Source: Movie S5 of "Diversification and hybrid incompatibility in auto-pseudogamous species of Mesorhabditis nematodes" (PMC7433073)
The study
The authors collected strains of Mesorhabditis nematodes, some sexual and some auto-pseudogamous. In auto-pseudogamous species, females need sperm from males of their own species to activate their eggs; most eggs then develop into females without using the sperm DNA, and a few use it and become males. The authors crossed different species and examined the outcome.

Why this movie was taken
It belongs to a set of recordings of embryos from crosses between two auto-pseudogamous species, to be compared with wild-type embryos of each species (other movies). Here the mother is M. simplex strain JU2864 and the father M. belari strain JU2817. A single embryo, mounted between slide and coverslip, is filmed by time-lapse DIC (transmitted light, no fluorescent marker, one panel). Embryos were recorded from the one-cell stage. The printed clock runs from 0 to 180 sec over 37 frames, so about 5 s per frame. No scale bar is given. Whether this embryo uses the sperm DNA is not stated.

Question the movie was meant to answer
How does an early embryo from this between-species cross look and behave while it is mounted and filmed?

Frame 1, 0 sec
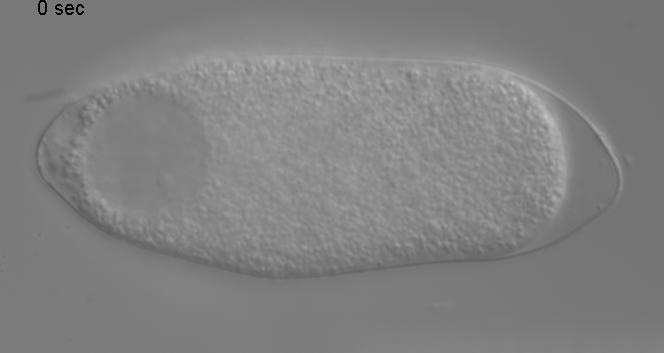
This is a one-cell nematode embryo: a yolk-granule-filled cytoplasm bounded by a contractile cortex and plasma membrane, enclosed in an eggshell. In *C. elegans*, fertilization starts a layered shell that is built during meiosis, and its lipid-rich inner permeability barrier controls what enters and leaves (PMC5603424). In auto-pseudogamous *Mesorhabditis*, sperm entry is needed to start development even when the sperm DNA is set aside (PMC13511141). This cross tests whether *M. belari* sperm can activate an *M. simplex* egg and support early development, including a shell robust enough to withstand mounting.

The egg has formed a shell and a large interphase-like nucleus, so activation has probably begun. This smooth, round nucleus excludes granules, spans about a fifth of the shell's length and lies near one pole. Another embryo of this cross and wild-type *M. simplex* embryos form similarly large nuclei, so the size alone is not a defect; no clear nucleolus shows here. It is probably a fully grown maternal pronucleus, but DIC cannot establish its parental origin. No second pronucleus is evident in this focal plane. No condensed chromosomes, spindle or furrow are visible.

At the opposite pole, the cell leaves a wide, clear space beneath the shell and its edge is smooth. Along the sides the cell already presses against the shell, which bulges on one side, and the cortex shows none of the ruffling seen in those comparison embryos. The egg may therefore already be swollen or squeezed. The membrane still holds the granules, and one frame cannot show whether the barrier is sound.

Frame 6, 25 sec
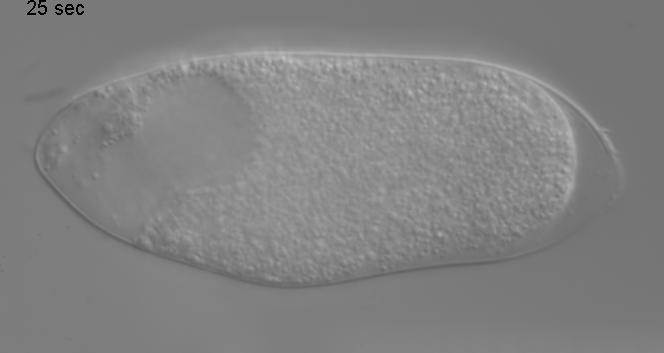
The embryo's internal organisation is failing rapidly at the nuclear end, rather than progressing toward division. Within about 5–10 sec the large clear compartment loses its closed outline on the side facing the bulging cortex, and a granule-free zone opens there. Its rounded edge against the yolk survives and moves toward the cell centre and the opposite cortex. Over the same seconds, clear fluid spreads under the membrane at this pole, and the granules that lined it break into loose clusters and scattered particles.

The remaining yolk is in rapid motion: granule patterns are largely unrecognisable from one 5-sec frame to the next, whereas in another embryo of this cross that stays intact they persist. The cell edge also advances slightly into the space at the opposite pole, and the embryo widens by about 6% at the bulge. Fluid entering through a leaky shell or torn membrane, or pressure from the coverslip, could probably drive these changes; focus drift exaggerates the granule turnover somewhat. Pronuclear migration alone would not explain the lost outline. No chromosomes, spindle or furrow appear.

The compartment is still best read as a nucleus at the start, but what follows could be a nucleus rupturing and spilling its contents, or a nucleus pushed aside by a new fluid pocket.

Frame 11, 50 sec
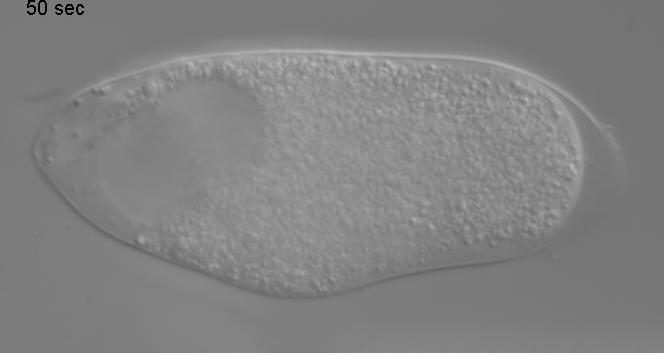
The embryo swells as fast as in the first 25 sec, widening about another 6–7% at the bulge, while the yolk begins to settle. The cell edge creeps a little deeper into the space at the far pole. Yolk granules look coarser and more loosely spaced near that pole, a granule-poor strip widens along the neighbouring cortex, and granule patterns start to last from one frame to the next. Water entry through a defective shell barrier would explain expansion with diluted cytoplasm; flattening under the coverslip could also spread the cell, and focus drift, visible as the far shell tip fades, could sharpen the granules.

At the nuclear end, the clear zone grows into an oblique oval, and the loose granule clusters beside it thin out into a row along the cortex. From about 35 sec, a faint curved edge marks its outer side, while the older rounded edge still abuts the yolk. It may be one swollen nucleus, or a nucleus lying against a fluid pocket that has its own boundary. No chromosomes, spindle or furrow appear.

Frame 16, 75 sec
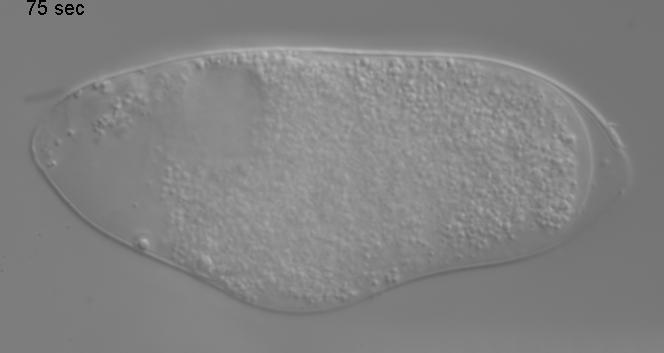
The embryo continues to swell while its contents separate into granule-rich and granule-free regions. At the nuclear end, the oblique clear oval loses its faint outer edge by about 60 sec, and two areas emerge: a rounded compartment against the lateral cortex and a clear zone filling the pole. Yolk-laden cytoplasm then moves up between their lower parts, and the rounded compartment looks smaller by 75 sec. Two areas favour a nucleus lying against a fluid pocket over one swollen nucleus, although a nucleus partly emptied into the pole would look similar. DIC cannot tell which.

At the far pole, the cell edge advances farther into the space under the shell, but from about 65 sec the granules lag behind it, leaving a clear layer beneath the membrane. By 70–75 sec a second thin clear layer opens under the crest of the side bulge, which keeps growing. The yolk itself now moves much less between frames, as a cohesive mass. Water entering through a leaky shell would probably lift the membrane off such a mass this way, though coverslip pressure could contribute. The smooth edge still holds the granules in, so the membrane has not visibly burst there.

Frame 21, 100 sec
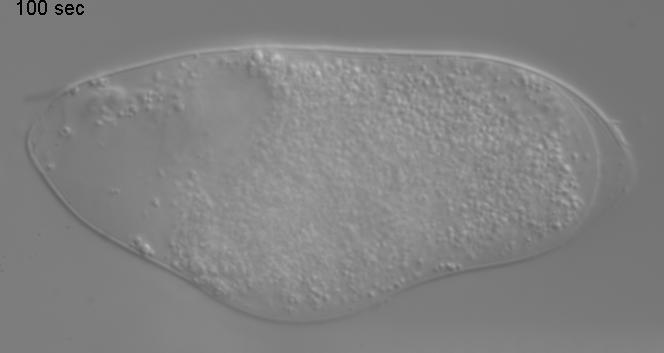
The embryo keeps swelling, and its rounded compartment is losing contrast on one side. The compartment against the lateral cortex blurs first on its lower and polar sides, from about 80–85 sec. By 100 sec it grades into the clear polar zone there, keeping a crisp edge where packed yolk abuts it. If this is the nucleus, its envelope may be failing and its contents mixing with the fluid, but a partly intact nucleus beside clear fluid would look much the same. Normal nuclear envelope breakdown is a poor fit, since no spindle or chromosomes appear, and focus drift may add to the blur.

The yolk mass is fraying at its edges. Its front toward the clear zone becomes ragged and sheds isolated granules, a few granules enter the clear layer under the far-pole membrane, and the clear layer under the side bulge is now plain. Deeper in, the yolk moves as a cohesive mass, with granules largely keeping their neighbours. The side bulge and both ends extend outward, so the shell itself is yielding. Water uptake would explain the dilution; coverslip flattening could add to the spread. The membrane still visibly retains the yolk.

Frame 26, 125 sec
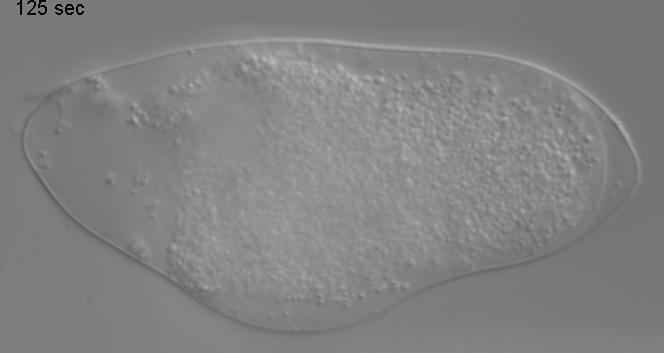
The embryo's yolk pulls away from the cortex as a loose mass surrounded by clear fluid, and only a reduced remnant of its rounded compartment persists. The compartment keeps a curved edge against the packed yolk until about 115 sec. At 120 sec that edge softens in a single step, together with a sharpening of the far-pole shell, so much of the change is a shift of focal plane. A smooth, granule-poor rounded patch stays in the same place at 120–125 sec, so a nucleus there has not visibly disappeared. Still no spindle, chromosomes or furrow appear.

The granule-free layer beneath the side bulge widens, and a new one opens along the opposite side toward the far pole from about 110–120 sec. At the nuclear-end pole, the new focal plane reveals a thin, curved membrane-like strand hanging from the shell with granules attached, as if membrane has peeled away there too. Continued water entry, with a cortex no longer holding the yolk, would explain this separation. Between 115 and 120 sec the outline widens about 4% at once, as expected if the new plane cuts a wider level of the egg, though sudden flattening is possible. Before that step the bulge grew slowly and steadily. Yolk remains enclosed, with no visible leak.

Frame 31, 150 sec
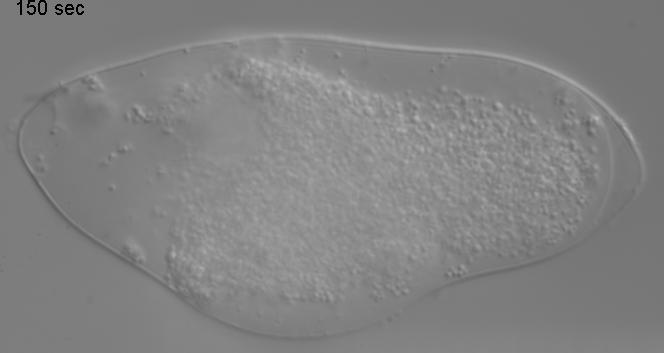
The yolk mass continues to detach from the cortex, now mainly along the side opposite the bulge. The clear layer there widens steadily and nearly doubles from mid-length toward the far pole, because the yolk edge retreats while the shell beside it hardly moves. This inward retreat argues against simple flattening. Continued water entry, with a cortical network that no longer anchors the yolk, would probably explain it, though a retracting cytoplasmic gel or settling granules could contribute. Granules within the mass largely keep their neighbours, so it behaves as a cohesive gel. The bulge still widens, by about 4% over this interval, and both ends creep outward, so swelling continues without an obvious slowing.

Isolated granules enter this layer, and the clusters in the clear polar region regroup from frame to frame, as expected if they drift in thin fluid. At the far pole, a smooth membrane-like edge persists under the shell and keeps advancing slightly. At the nuclear end, the thin strand with attached granules still hangs inside the shell. Along most of the sides no separate membrane is resolved, so the shell alone may be retaining the yolk there.

The smooth, rounded, granule-poor patch persists at the compartment's position, so a nuclear remnant may survive. No spindle, chromosomes or furrow appear.

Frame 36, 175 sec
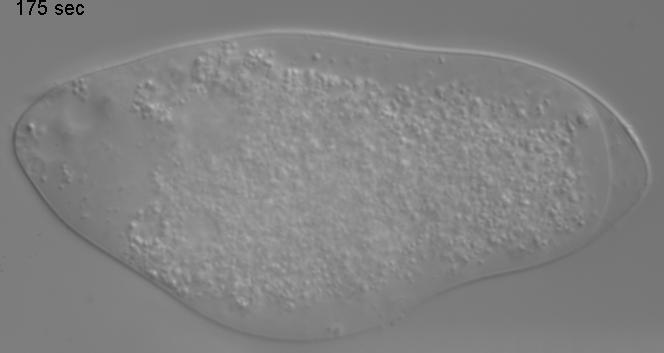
The cohesive yolk mass suddenly loosens and rearranges after 160 sec. Until then the clear layer opposite the bulge is still widening and granules largely keep their neighbours; over 160–175 sec the granule pattern is remade throughout the mass. The yolk front on the bulge side advances toward the nuclear-end pole, and on the other side dispersed granules give way to thicker clumps reaching toward the shell. A focus shift at 160–165 sec accounts for part of the first step, but rearrangement continues after focus steadies. The gel that held the yolk together has probably given way, letting granules mix in diluted cytoplasm.

Other boundaries shift with it. The clear layer opposite the bulge narrows by about a third at mid-length, and a new gap opens on the bulge side toward the far pole. The smooth membrane-like edge at the far pole, which had been advancing, steps back slightly, and the space beneath the shell widens again. The bulge stops widening by about 165 sec while both ends still creep outward. Together these could mean that fluid or pressure has been redistributed inside the shell, but no breach is visible, and the new focal plane may contribute.

The hazy patch persists, shrinking as granules encroach; it could be a nuclear remnant or a fluid pocket. Two smooth round bodies, perhaps vacuoles, become distinct near the nuclear-end pole. No spindle, chromosomes or furrow appear, and no yolk escapes.

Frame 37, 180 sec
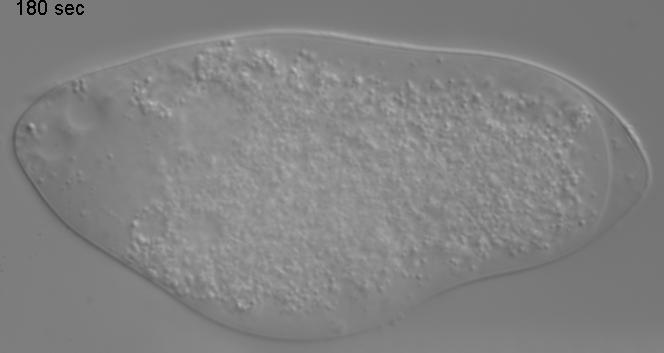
The embryo ends the recording disorganised and still undivided, with its yolk loosely spread in diluted cytoplasm. The shell outline barely moves in these last 5 s, so swelling has nearly stalled. Inside, the rearrangement is subsiding: in the centre, the bulge and the front near the nuclear end, most granules keep their neighbours and drift together slightly. Patterns still change near the far pole, and a new clump appears at the yolk edge opposite the bulge, partly filling the clear layer there. Such movement fits passive drift in a cytoplasm with little cytoskeletal order. Two rounded outlines at the nuclear-end pole stay distinct, perhaps fluid vacuoles.

The hazy patch remains, with no spindle, chromosomes or furrow. The smooth boundary at the far pole still excludes yolk from the space under the shell; it could be plasma membrane or a detached inner shell layer.

Overall, this cross-derived egg swells and loses compartments within three minutes, probably through a weak shell barrier under mounting stress. Another embryo of the same cross, and wild-type *M. simplex* embryos, kept shell shape and a ruffling cortex for half an hour or so when filmed, so collapse is neither the usual fate of mounted eggs nor inevitable in this cross. One embryo cannot separate hybrid fragility from mounting damage.

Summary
A newly activated nematode egg depends on its shell's inner permeability barrier to control water, and on its cortex and cytoskeleton to organise yolk, nuclei and spindle. This one-cell embryo loses that organisation within three minutes. At 0 sec, yolk fills the cell around a large, round nucleus near one pole, but the cortex does not ruffle and the shell already bulges on one side. Within 5–10 sec the nucleus's outline opens on one side and fluid loosens the yolk at that pole; its edge against the yolk lasts to about 115 sec, and a shrinking smooth patch to the end. Meanwhile the embryo enlarges, about 9% in length and 40% in width, mostly through the bulge, which widens steadily until about 165 sec. Clear layers separate yolk from the cortex at the far pole from about 65 sec, under the bulge from 70–75 sec, and opposite it from 110–120 sec. Yolk granules move rapidly at first, settle into a cohesive mass by about 75 sec, then rearrange at 160–175 sec as the yolk spreads. Water entry through a defective barrier probably drives this; coverslip flattening may contribute. No chromosomes, spindle or furrow appear.

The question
The movie answers partly. This embryo begins with one large nucleus (0 sec) but cannot keep its shape or internal order while mounted: the nucleus is irregular by 25–50 sec, the embryo is wide and bulging by 100 sec, clear layers surround retracted yolk at 150 sec, and at 180 sec it is swollen, disorganised and undivided. This fits osmotic or mechanical fragility, probably from a poorly formed shell: *C. elegans* embryos with defective shells swell in water (PMC1635065), and permeabilised ones are too fragile for coverslip compression (PMC3173474). Wild-type *M. simplex* embryos, and another embryo of this cross, stay intact when filmed for half an hour or so. Collapse is therefore abnormal but not inevitable in the cross, and mounting damage to this one egg remains possible. Nor does the movie reveal whether sperm DNA was used.

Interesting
First, the shell deforms unevenly: one side bulges while the indentation beside it, toward the far pole, persists. This could mean a locally thin or weak shell, or uneven coverslip pressure. The deformation is clear, its cause uncertain. Chitin staining, electron microscopy, and filming without compression or in isotonic medium would separate these.

Second, the earliest failures are local. The nucleus opens and yolk leaves the cortex at the nuclear-end pole within the same 5–15 sec, about a minute before yolk lifts off elsewhere. Fluid may enter there first, or coverslip force may concentrate there. I am fairly sure of the place and order, less of the cause. DNA and nuclear-envelope markers, an impermeant dye added outside, and focal stacks would test this.

Third, a smooth boundary at the far pole keeps yolk out of the space beneath the shell through 180 sec. It advances until about 160 sec, then steps back slightly as the yolk loosens and the bulge stops growing. It may be plasma membrane or the permeability barrier, and the change could be a release of internal pressure, though focus shifted in the same step. This is moderately uncertain. A membrane dye, labelled actin and focal stacks would show which layer holds and whether it gives way.

